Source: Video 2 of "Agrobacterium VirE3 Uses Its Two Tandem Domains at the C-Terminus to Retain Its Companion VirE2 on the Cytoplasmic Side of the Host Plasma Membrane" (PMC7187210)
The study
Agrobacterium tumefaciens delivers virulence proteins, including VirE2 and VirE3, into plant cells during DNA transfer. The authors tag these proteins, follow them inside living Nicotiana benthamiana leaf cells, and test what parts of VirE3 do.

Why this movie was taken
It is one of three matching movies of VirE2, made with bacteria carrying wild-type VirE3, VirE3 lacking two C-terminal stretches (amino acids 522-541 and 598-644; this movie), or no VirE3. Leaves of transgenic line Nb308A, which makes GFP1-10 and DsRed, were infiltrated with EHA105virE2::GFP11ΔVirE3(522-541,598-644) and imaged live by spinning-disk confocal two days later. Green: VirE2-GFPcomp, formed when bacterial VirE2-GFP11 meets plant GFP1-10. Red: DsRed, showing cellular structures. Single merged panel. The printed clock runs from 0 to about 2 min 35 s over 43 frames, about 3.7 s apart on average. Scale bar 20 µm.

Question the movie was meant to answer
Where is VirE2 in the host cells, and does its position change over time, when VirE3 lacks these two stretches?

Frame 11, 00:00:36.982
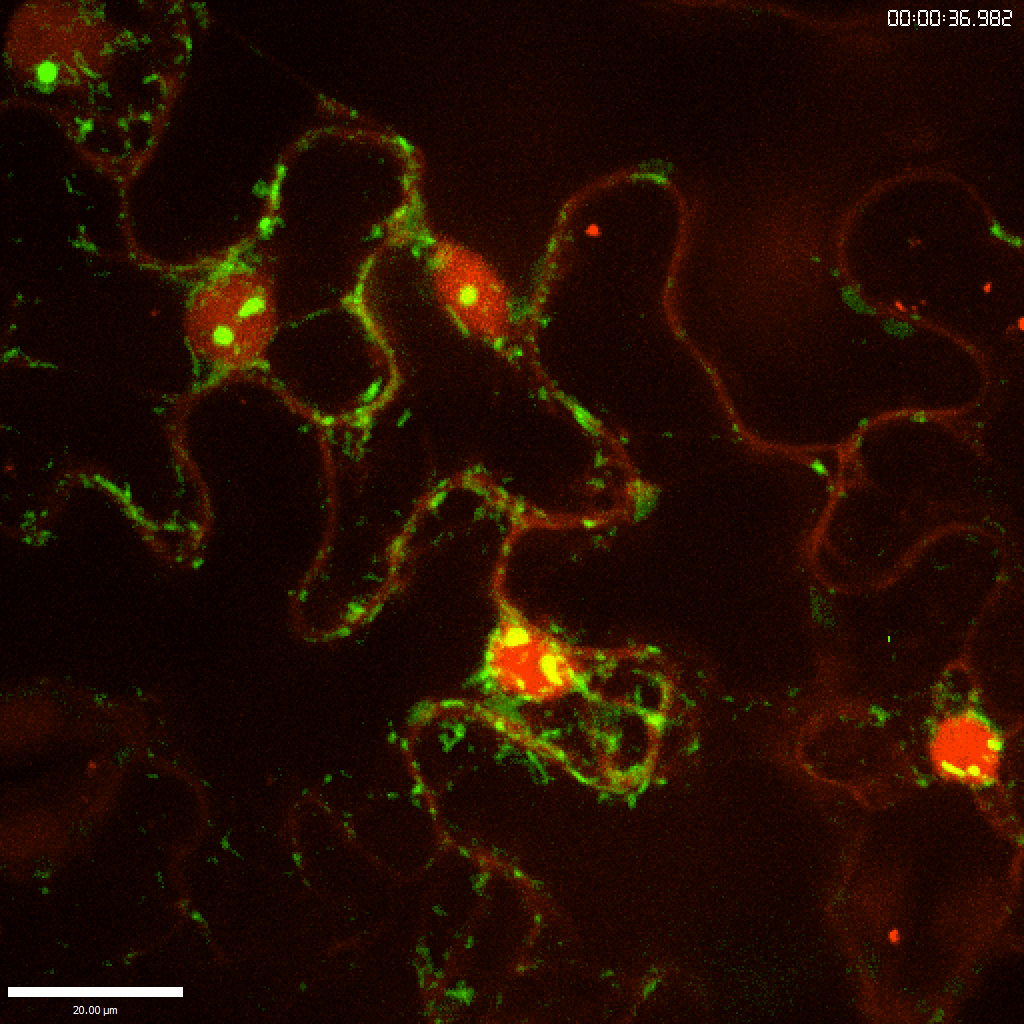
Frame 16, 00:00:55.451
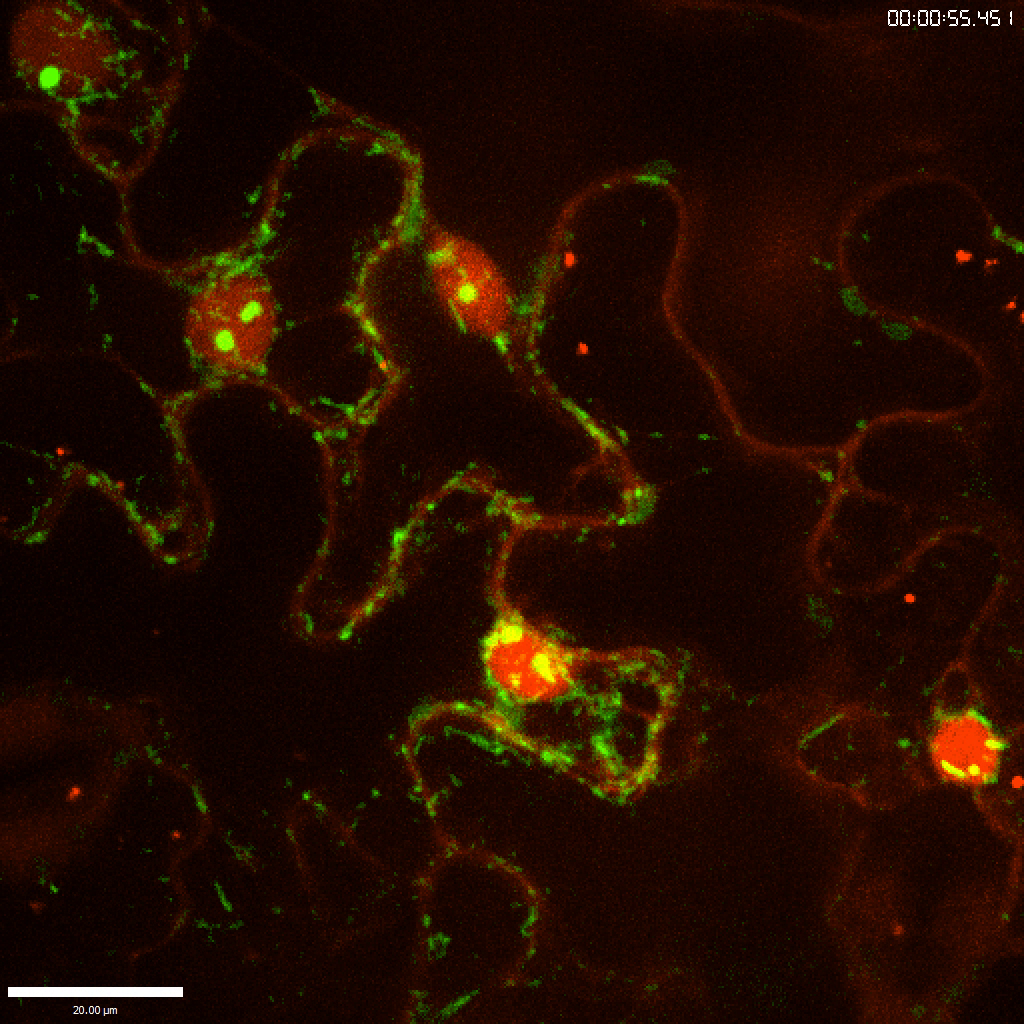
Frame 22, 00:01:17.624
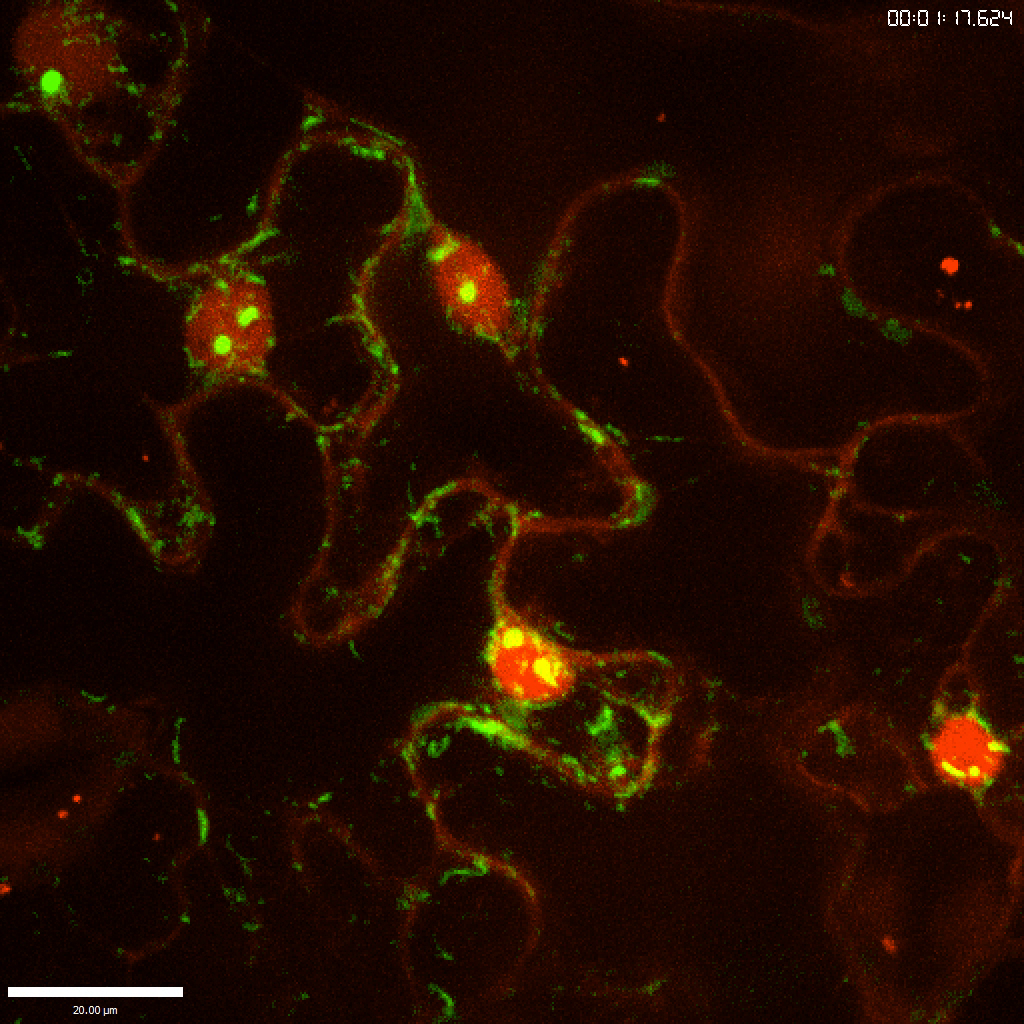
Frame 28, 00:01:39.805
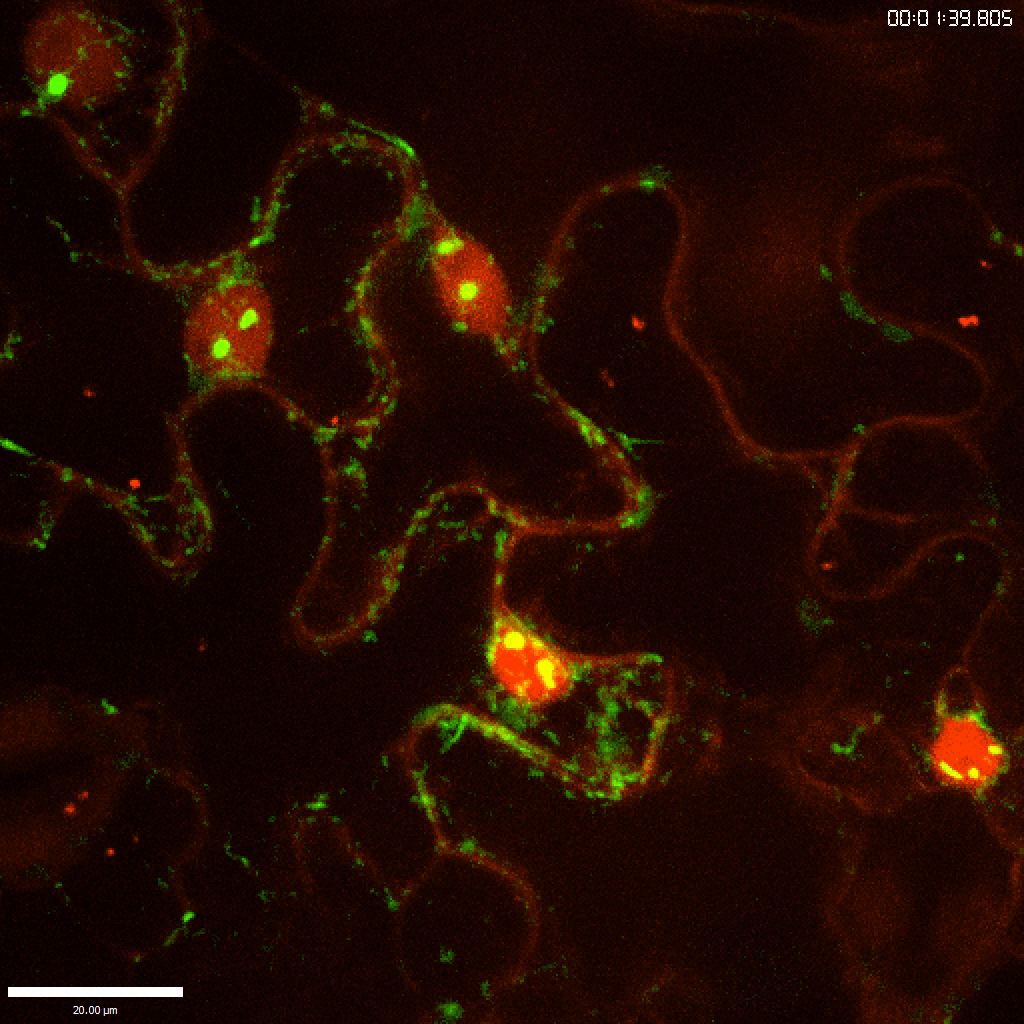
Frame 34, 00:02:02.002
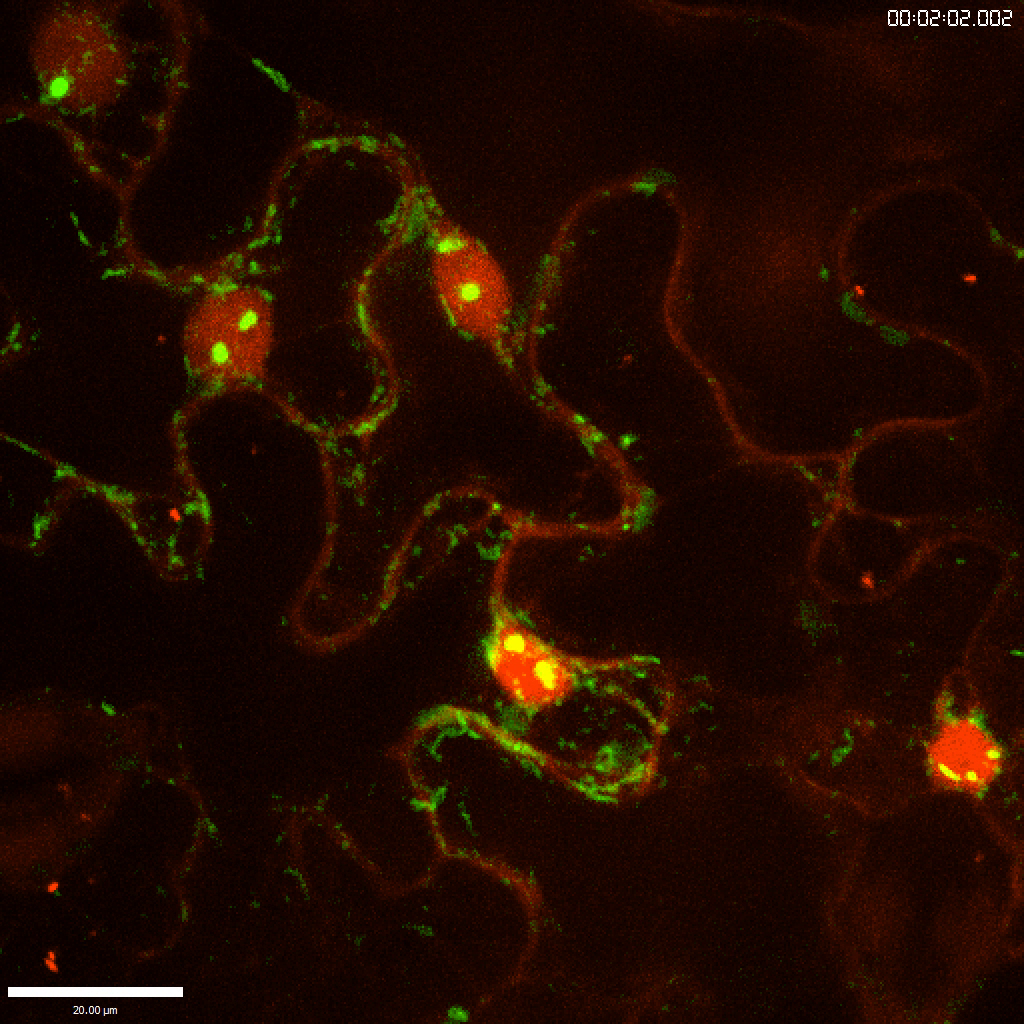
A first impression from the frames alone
The only new nuclear VirE2 patch builds at the pole facing a VirE2-rich neck and the direction of nuclear movement. Seen: VirE2 is faint at this pole early, then forms a compact patch that grows and holds. The notes record growth from about 0.3 to 3.5 µm² and slow movement of the nucleus toward that pole. What deserves further attention is the coincidence of place: the patch faces the neck where lobe traffic converges. Inference: traffic may pile VirE2 against the envelope, the moving nucleus may press into the cytoplasm and trap it, or nuclear movement may simply bring an existing body into focus. If real, it gives a rare chance to time formation of a nuclear-associated body.

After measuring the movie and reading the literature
Patch at nuclear pole brightens; cause unresolved
In one plant nucleus, a dim patch of bacterial VirE2 protein already present at one end became about twice as bright within a minute, but the visible slice of the nucleus changed over the same period, so a single-plane movie cannot show that a new body formed.

The test that would settle this finding, total patch signal through depth, cannot be run on a single-plane movie. What follows concerns one patch in one nucleus.

VirE2 at the upper pole of the upper-middle nucleus does become brighter and stays brighter. The patch is not new: a dim, granular patch occupies the same pole in frame 1. Its signal rises about 2.1-2.3 times, mainly between 41 and 96 s, and then clips the display, so this is a lower bound. Its footprint barely changes: 7.0 to 8.3 µm² at a low threshold and 3.2 to 3.5 µm² at half its own maximum. Large growth appears only at a high fixed threshold.

None of eight other tracked nuclear bodies, four here and four in S1/S3, brightens. Bleaching or a display change therefore cannot explain the rise. S3 has a bright pole body beside a VirE2-rich strand from its first frame, and it does not grow.

The proposed drivers do poorly. The neck is dimmer during growth and does not predict the next change (rho 0.10, p 0.51). The one clear delivery, a rod at frames 37-39, raises the signal to 81.5k, but it is back to 54.2k by frame 43. Neck brightness is not flux, so this weakens the idea without excluding it. The nucleus moves little and mostly before the brightening.

A changing optical section is my preferred cause, at only about 50%. The pole edge moves out 1.2 µm and levels off as the patch does, the DsRed profile across the pole changes shape, and other nuclei change section the opposite way, showing local depth shifts. Several measurements go against it. Once slow trends are removed, patch signal follows neither nuclear area (p 0.14) nor pole edge (p 0.50); only the DsRed dip remains related (p 0.018, uncorrected). The section grows by only about 9%, the central body stays steady, and no early and late frames with matching sections exist for a fair comparison. Real recruitment or compaction stands at about 40%. Whether the patch lies inside the nucleus or in a cytoplasmic cap is unknown.

The source paper uses this movie for loss of stable VirE2 at the cell border; its text, Figs 1 and 4 and supplement do not follow nuclear bodies. VirE2 moving along the ER toward the nucleus is known (PMC5824935). What would be new is the timed brightening of one polar patch, and its cause is untested. A fast z-stack with an envelope marker would decide. This movie does not time the birth of a nuclear body.

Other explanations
1) Real gain or compaction of VirE2 at the pole, about 40%. For: at least 2.3x more signal while whole-frame green falls from 15.6 to 10.6; steady central body; section changes look small for a doubling; strands from the neck touch the patch at frames 23 and 36-39. Against: dim precursor of the same footprint; the pole's DsRed profile changes at the same time. Untested without z-stacks.
2) Neck traffic as the driver (part of rival 1), about 10%. Against: neck green is lower during growth (83.7 in frames 1-10, 57.1 in 21-30; rho -0.54) and does not predict the next change (rho 0.10, p 0.51). In the 1 clearest visible delivery, a rod at frames 37-39, ROI signal rises to 81.5k and is back to 54.2k at frame 43: no lasting gain. Caveat: mean neck green is not flux, and part of the soft green there may be a plastid (inference from texture).
3) The moving nucleus traps cytoplasm, about 5%. Against: most displacement precedes most brightening.
4) Overlap of passing granules, about 5%: explains spikes such as frame 39, not the lasting rise.
Bleaching and display clipping cannot create a rise; clipping hides its upper end.

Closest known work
Nearest: PMC5824935 (opened in passages): VirE2 from bacteria moves along the ER/actin network toward the nucleus, and ER continuity with the envelope is proposed to bring it to pores. Same reporter and traffic. Left as new, if real: brightening of one existing patch at a nuclear pole, timed over about a minute, n = 1.
PMC8213393 (opened in passages): reviews delivered VirE2 as mostly cytoplasmic filaments with a few in the nucleus. Relevant because the patch's side of the envelope is unknown.
PMC3937733 (opened in passages): translocated VirE2 forms filaments in recipient cells, mainly yeast; no nuclear pole body in the passages read.
PMC7187210: source paper, not described there.
PMC6940882 (not opened; abstract opening only): live imaging of T-DNA, a different target.

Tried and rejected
Matched-section comparison (early and late frames with nuclear area within 2% and pole edge within 3 px): 0 pairs, so it cannot decide. A check (automatic detection) returned nothing and is not used. A check's left and top-left tracks started off target and its frame-1 values elsewhere are mis-seeded; replaced by a check. A check's edge distance has failures (value 20); replaced by a check. A check lost the central body at frame 39 (not used). DsRed could not settle the side of the envelope: red at the patch is about 0.7-0.9 of nuclear interior and a shallow minimum lies between it and the nuclear centre, which fits a cytoplasmic cap or a peripheral nuclear body.

